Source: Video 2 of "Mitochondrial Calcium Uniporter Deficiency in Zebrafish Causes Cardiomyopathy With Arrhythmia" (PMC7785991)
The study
The authors used TALENs to make a zebrafish line with an 11-nucleotide frameshift deletion in the first exon of MCU, the mitochondrial calcium uniporter, the main route for calcium entry into the mitochondrial matrix. They examine the structure, function, electrical activity and gene expression of the mutant hearts.

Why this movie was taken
It shows a heart removed from an MCU mutant fish and filmed whole; a companion movie (Supplementary Movie 1) shows a wild-type heart. The section of the paper deals with adult fish, but the exact age of this animal is not given. Single panel, colour view with no fluorescent marker described; the colours are not explained as reporting anything. The zebrafish heart has one atrium and one ventricle, but nothing in the frames is labelled, so which part is which is not marked. There is no printed clock or scale bar; frame rate, duration and magnification are not stated. 300 frames.

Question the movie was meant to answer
How do the parts of an explanted MCU mutant heart move over time, and how does any movement compare between the chambers?

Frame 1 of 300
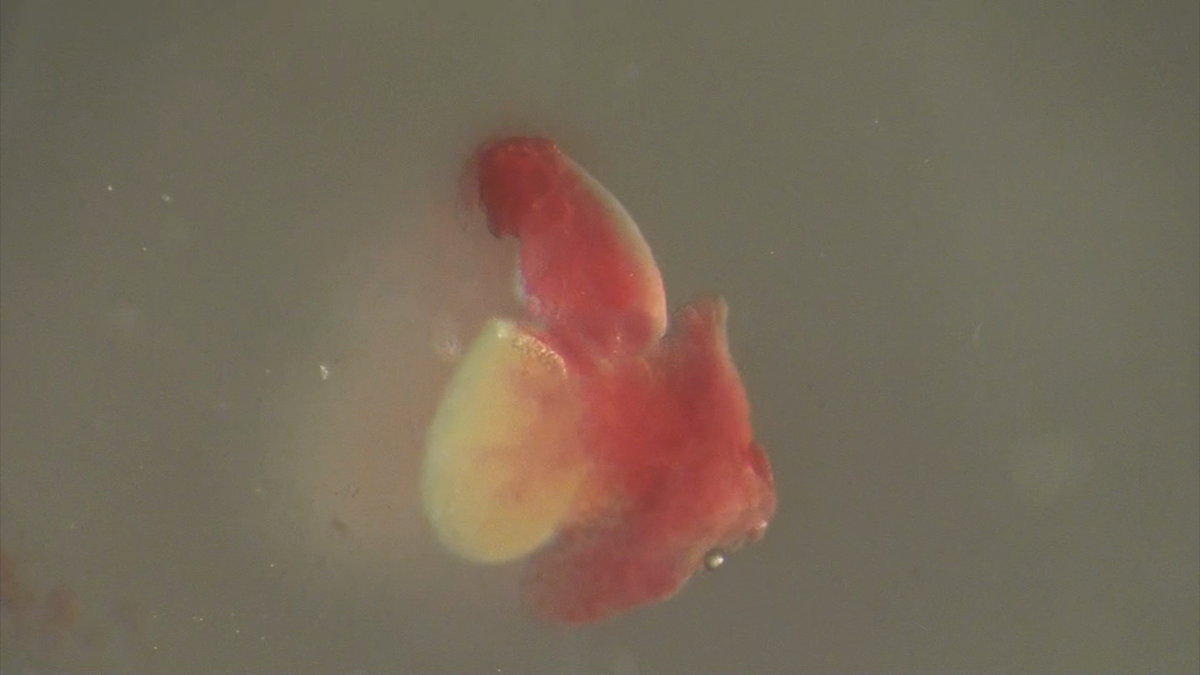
This is a whole heart cut free from its nerves and circulation, so any beat has to come from its own pacemaker cells. In adult zebrafish generally, these cells form a ring where the sinus venosus meets the atrium (PMC3473062). Excitation spreads through the atrium, slows at the atrioventricular canal, then activates the ventricle, which ejects into the bulbus arteriosus, an elastic outlet of smooth rather than cardiac muscle (PMC4735684). In each cardiomyocyte, calcium triggers contraction, and MCU lets some of it into the mitochondrial matrix, where it can stimulate ATP production. The movie asks whether atrium and ventricle still beat at a matched rate without normal MCU.

The parts are unlabelled, so my assignments are provisional. The compact, smooth ovoid with a rounded free apex is probably the ventricle, its pallor suggesting thick muscle holding little blood. The broad, irregular, blood-filled sac beside it is probably the thin-walled atrium. The tapering piece with a pale wall and a dark, probably clotted cut end is most likely the bulbus. The companion wild-type heart has the same layout: a pale-walled ventricle, a blood-filled atrium on its flank and a pale, tapering outlet at its base.

The atrium and presumed bulbus still hold blood, and haze beside the heart suggests some has leaked out. The pale ventricle could be contracted or simply drained; one frame cannot separate these, or show whether either chamber is beating.

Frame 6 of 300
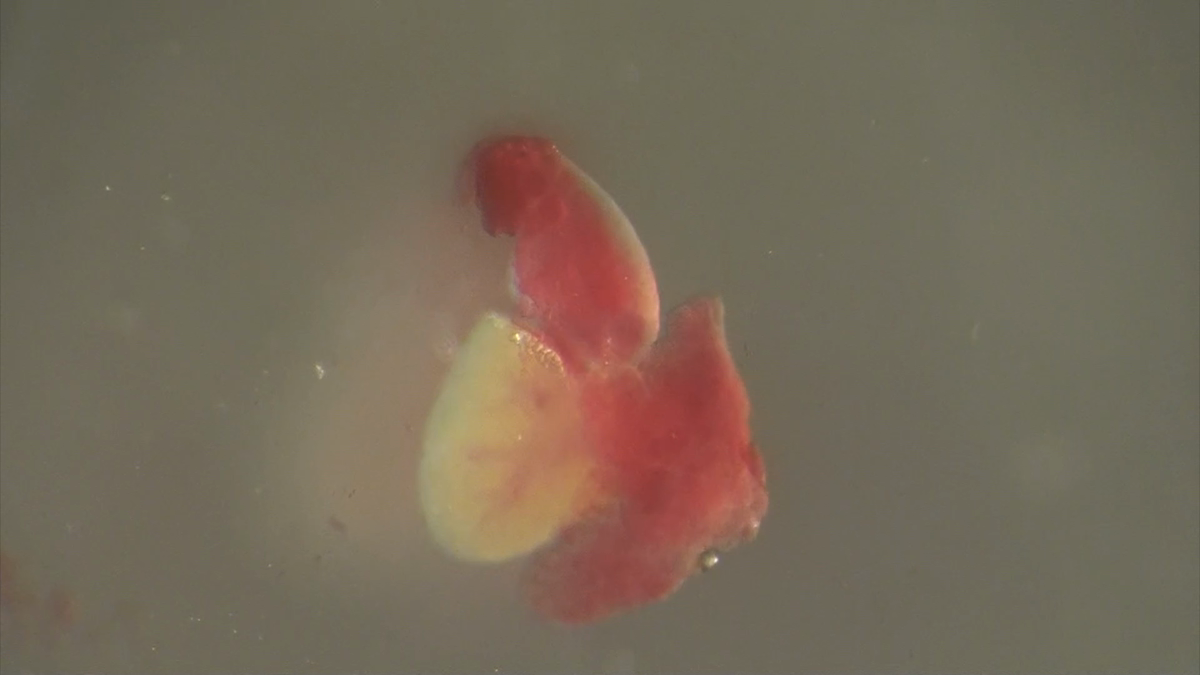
The presumed ventricle is taking in blood from the atrium. Reddish streaks fan from the atrial side toward the free wall and strengthen over the first four or five frames, probably blood entering the spaces between trabeculae, the muscle ridges lining a zebrafish ventricle. The chamber swells as it fills, by about 3% in projected area, and its base moves away from the apex. This filling supports calling the chamber the ventricle.

Over the same frames the presumed atrium's outer wall draws inward and its narrow tip rises, so the atrium is already changing shape as the movie opens and is probably coming to the end of a contraction. The presumed bulbus makes a comparably large movement: it swings inward as the ventricle swells, while its size hardly changes, so it is more likely pushed aside than distended.

Filling of this kind needs only a slack ventricle and pressure from the atrium. It does not show that ventricular muscle was active a moment ago and is now relaxing. One partial filling phase cannot yet give either chamber's rate.

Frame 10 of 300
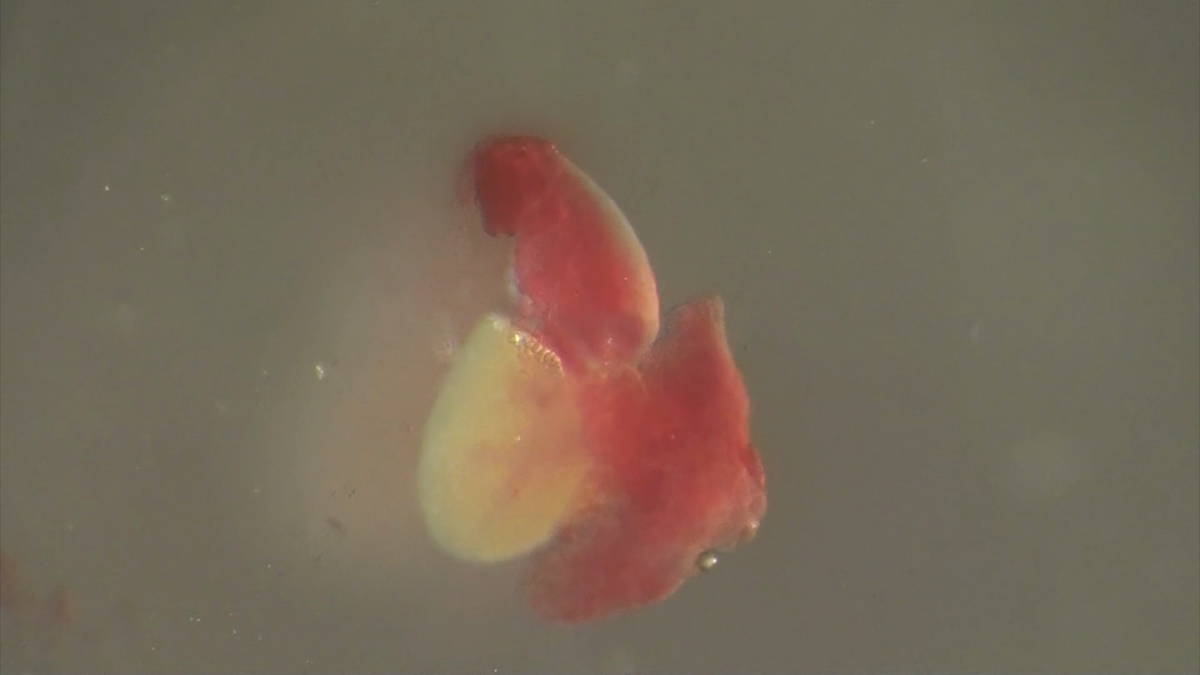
The presumed ventricle is starting to give back the blood it took in. The streaks between its trabeculae fade steadily to a faint blush, the base begins to drop back toward the apex, and the presumed bulbus stops swinging inward and turns outward again. Surface texture near the base stays sharp, so loss of focus is unlikely to explain the fading. The ventricle is still about 2–3% larger in projected area than in the first frame, so it is returning from being stretched and has not shrunk below its starting size.

Contracting trabeculae could squeeze the blood out, but so could elastic recoil of a stretched, inactive wall once atrial pressure falls. The atrium's outer wall has already come to rest, with no new contraction or refilling, and the bulbus does not visibly swell, so any ejected volume is small or escapes backward or through the cut vessels. This mutant ventricle is therefore filling and emptying, but nothing yet shows that its own muscle drives the emptying.

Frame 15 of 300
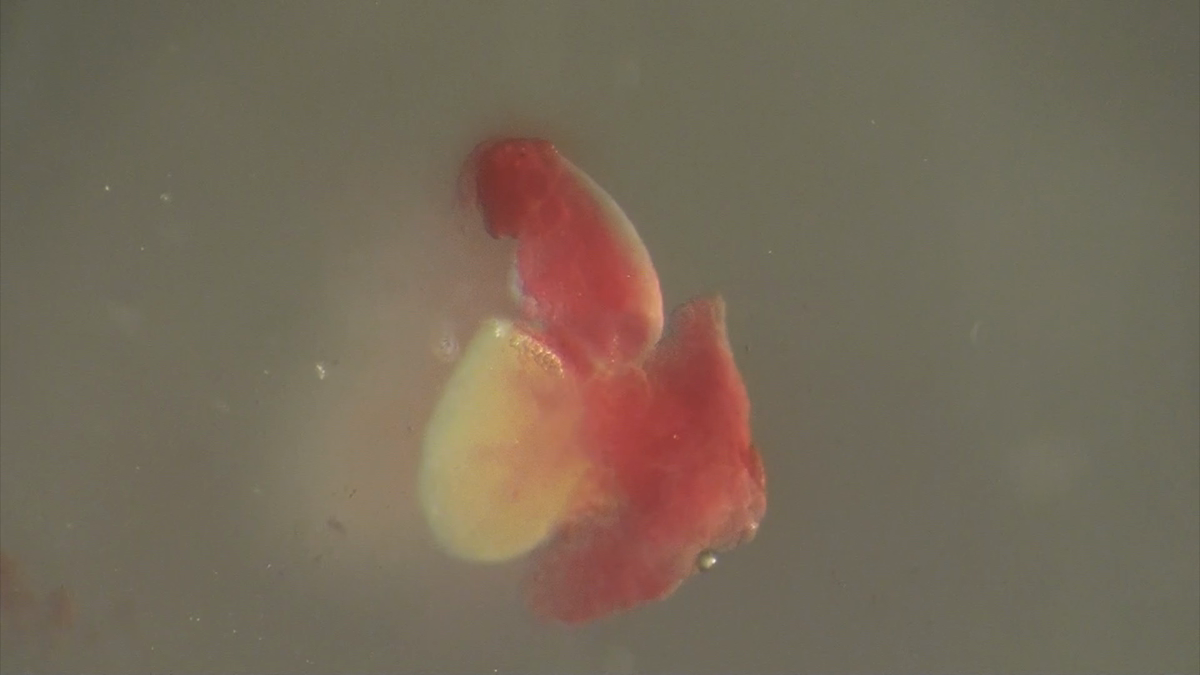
The presumed ventricle settles back to its resting size and stays there. Its base finishes dropping toward the apex by about frame 13, the last of the extra blush fades, and the chamber ends at the size it had in the first frame, with no new streaks. The presumed bulbus swings outward at the same time, further than any other part moves here, and stops when the ventricle does, so the swing probably follows the ventricle's shrinking; its own size does not visibly grow as ejected blood would make it.

A slow return that stops at rest looks like a stretched wall recoiling. An active beat looks different in the companion wild-type heart: after filling, the ventricular free wall moves inward well past its resting position and holds there before relaxing. No such phase follows filling here, though a contraction too weak to move the outer wall cannot be excluded. The atrium's outer wall and tip hold nearly still, so the whole preparation is now briefly quiet.

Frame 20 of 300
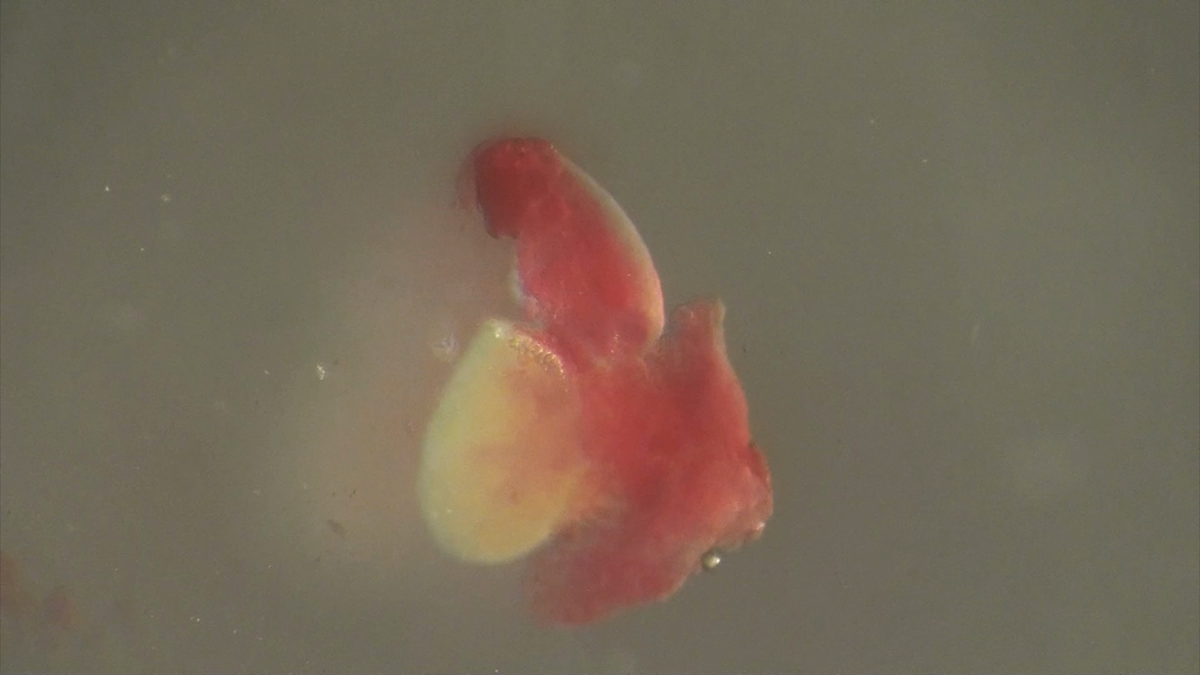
The atrium now moves on its own, probably starting a contraction. It stays nearly still for about three frames, then changes shape abruptly: its narrow upper tip draws down toward the body of the chamber while the lower outer wall bulges outward, carrying the attached bubble with it. The ventricular apex and the loose material in the bath hold their positions, so this is not drift of the preparation. An abrupt start fits cardiomyocytes activated together through gap junctions. Muscle shortening in one region could push blood into a more compliant one, although recoil and refilling after an unseen contraction could also make the wall bulge.

The ventricle keeps its outline, but a faint reddish blush returns on the atrial side. It may be starting to relax and admit blood, though the change is too slight to be sure. This is the first clear sign that the mutant atrium is active. It moves without a matching ventricular contraction, which normal atrioventricular delay could explain as well as uncoupling.

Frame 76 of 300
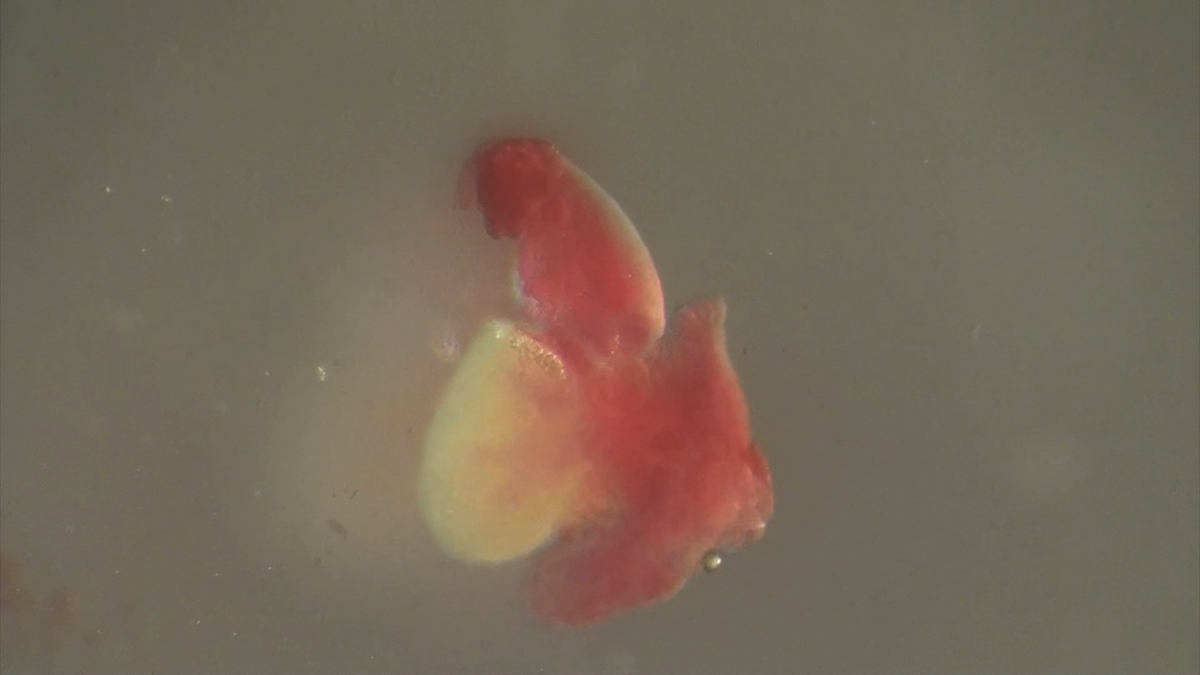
The mutant atrium is sustaining a rhythm, and the presumed ventricle fills and empties once for each atrial beat. The atrium has begun three more contractions in this interval, 18–19 frames apart. Each starts abruptly: within about two frames the atrial tip is pulled down while the outer wall bulges outward. Muscle shortening at the tip together with the bulge points to the onset of contraction pushing blood into a more compliant region, rather than late refilling.

Ventricular filling follows. The blush peaks about three frames after the atrium starts to move, the streaks between the trabeculae are clearest one or two frames later, and they fade over the next six or seven. The atrial wall has drawn back in by then and stays in until the next beat.

Recurrence shows that the ventricular change is driven by the heartbeat, but not which chamber drives it. An atrium pumping into an inactive ventricle would give the same matched cycles, so electrical conduction to the ventricle is not shown. Neither chamber has visibly dilated.

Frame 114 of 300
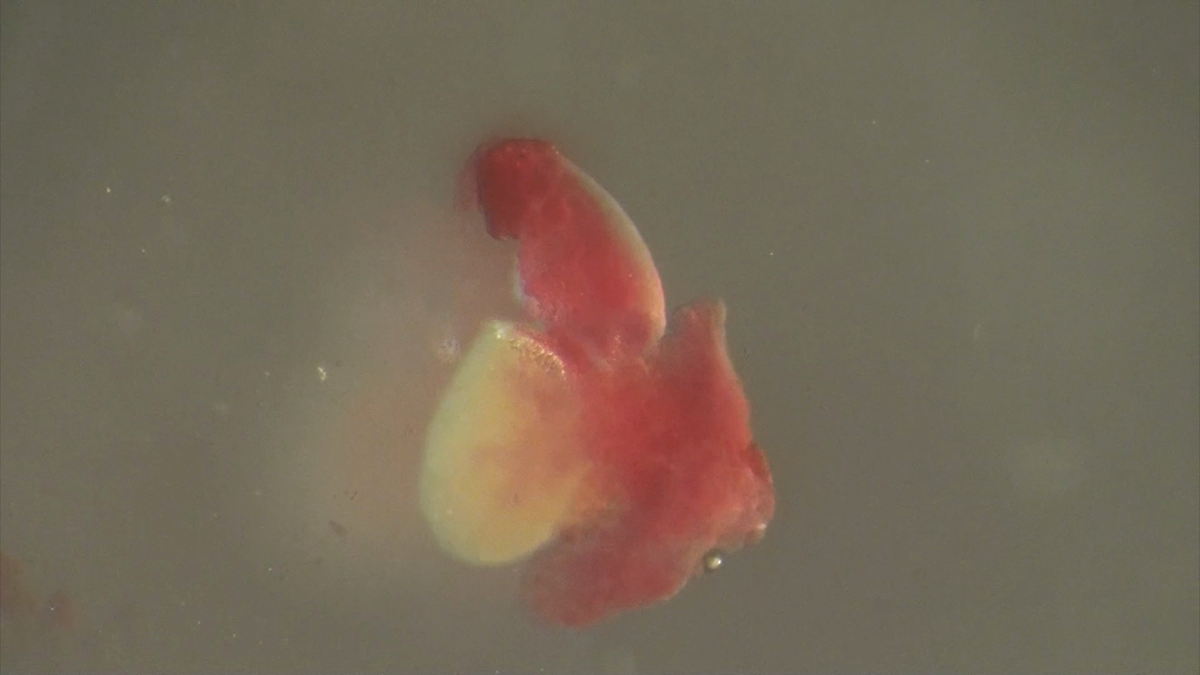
The mutant atrium holds a steady rhythm with no dropped beat; two more contractions begin in this interval, about 19 frames apart, and each is followed by one ventricular filling.

As blood streaks appear between the trabeculae, the ventricular base rises and the whole chamber enlarges by about 3% in projected area. It stays enlarged for several frames, then the base drops and the streaks fade until the chamber is back at its resting size about 13 frames after the atrial onset. The base therefore only undoes its earlier rise. That is shortening from a stretched length, which recoil can produce, and is not evidence of active contraction.

The presumed bulbus pivots inward while the ventricle is enlarged and outward as it shrinks, with almost no change in its own size. This fits being carried by the ventricular base better than being stretched by ejected blood.

Pacemaking and atrial contraction evidently still have the ATP and calcium cycling they need. Whether another calcium uptake route compensates for MCU cannot be seen here.

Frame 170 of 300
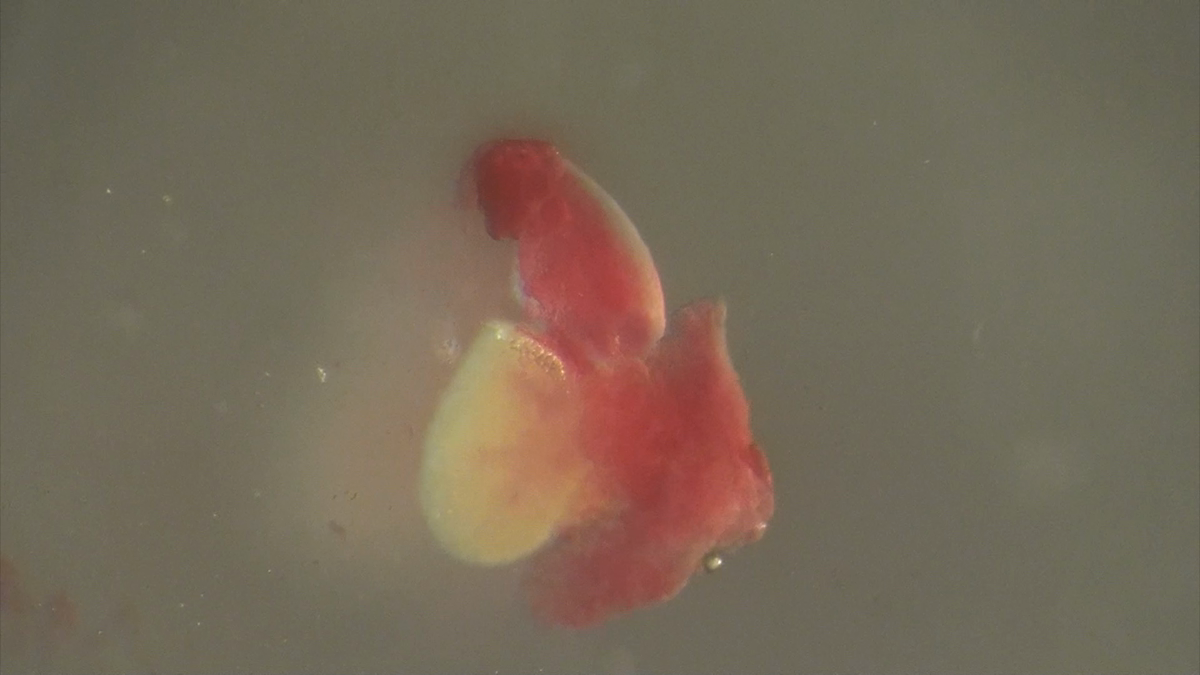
The mutant heart keeps its steady rhythm: three more atrial contractions begin over these 56 frames, each followed by one ventricular filling. Chamber size, ventricular pallor and the blood haze beside the heart are nearly unchanged, and the atrial bulge is as large as before, so there is no sign of fatigue, dilation or worsening leakage.

The atrium's outer wall stays drawn in until the end of each cycle, then moves outward within about two frames, as the tip is pulled down and while the ventricle is still pale. With no venous return in an explant, this abrupt bulge is best read as the onset of atrial contraction pushing blood into a compliant region. The companion wild-type atrium also changes shape unevenly when it contracts, one lobe drawing in while the outer side bulges, so the bulge itself need not be a mutant defect.

The ventricle repeats its earlier sequence, swelling with streaks of blood and then returning to its resting size, with no further inward movement that would mark its own contraction.

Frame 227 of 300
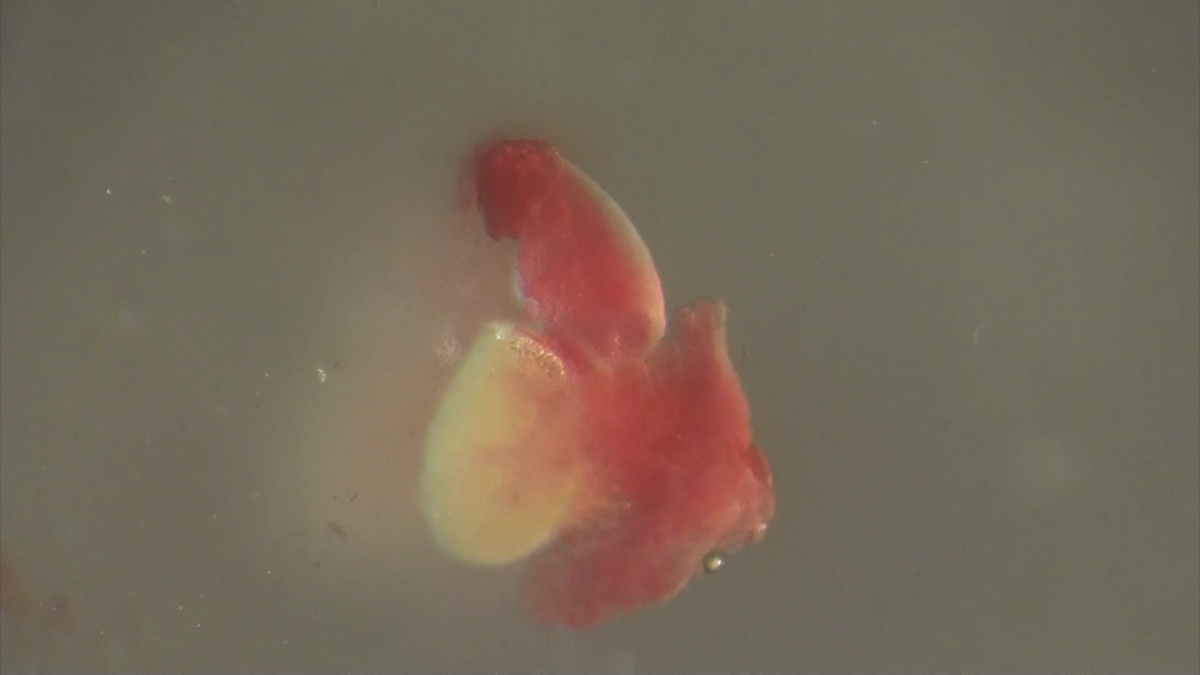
The mutant heart's pacemaker is still firing at a steady rate: three more atrial contractions begin over these 57 frames, 19 frames apart. Each sends blood into the ventricle, but whether the electrical impulse also crosses cannot be told from this. Chamber size, pallor and leaked blood look unchanged, so neither energy supply nor atrial excitability is visibly failing.

The order of events makes atrial contraction the main filling force, as expected without venous return. The atrium bulges abruptly, the ventricular blush peaks about three frames later, and the chamber then stays slightly enlarged, its base raised and the bulbus swung inward, until it returns over about five frames. The narrow atrial tip also creeps back slowly over much of the cycle, so the ventricle may simply be held stretched until the atrium relaxes.

The ventricle is pale and still for roughly the last third of the cycle. A relaxed, inactive ventricle awaiting the next atrial push explains that hold without invoking a prolonged contraction. Without calcium or voltage signals, a feeble contraction hidden within the return cannot be excluded.

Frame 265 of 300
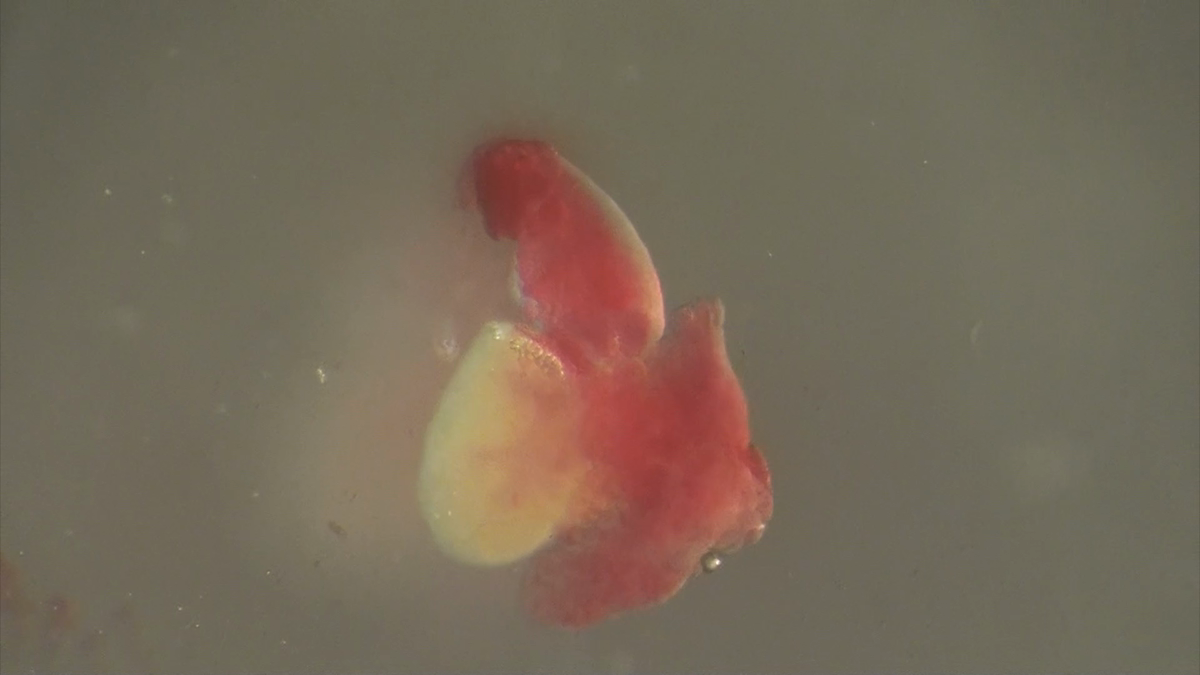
The mutant heart holds its rhythm: after 38 frames and two more atrial contractions it is back at almost the same phase, with no visible change in chamber size, pallor or leakage. In each cycle the ventricle blushes and swells after the atrium bulges, the bulbus swings inward as this happens, and both then return to rest before the next atrial bulge.

This regularity suggests that pacemaker firing and atrial contraction can run without normal MCU, at least over this short recording. It says nothing firm about conduction to the ventricle, whose movement can be explained by blood pushed in from the atrium. Tolerance of MCU loss has a precedent: the cardiac phenotype of mice lacking MCU from birth is reported to be surprisingly mild, whereas heart-specific loss gives different and more severe effects (PMC7525533). An unstimulated, denervated explant does not test how such a heart copes with demand. Without a known frame rate, a steady but abnormally slow or fast beat also remains possible.

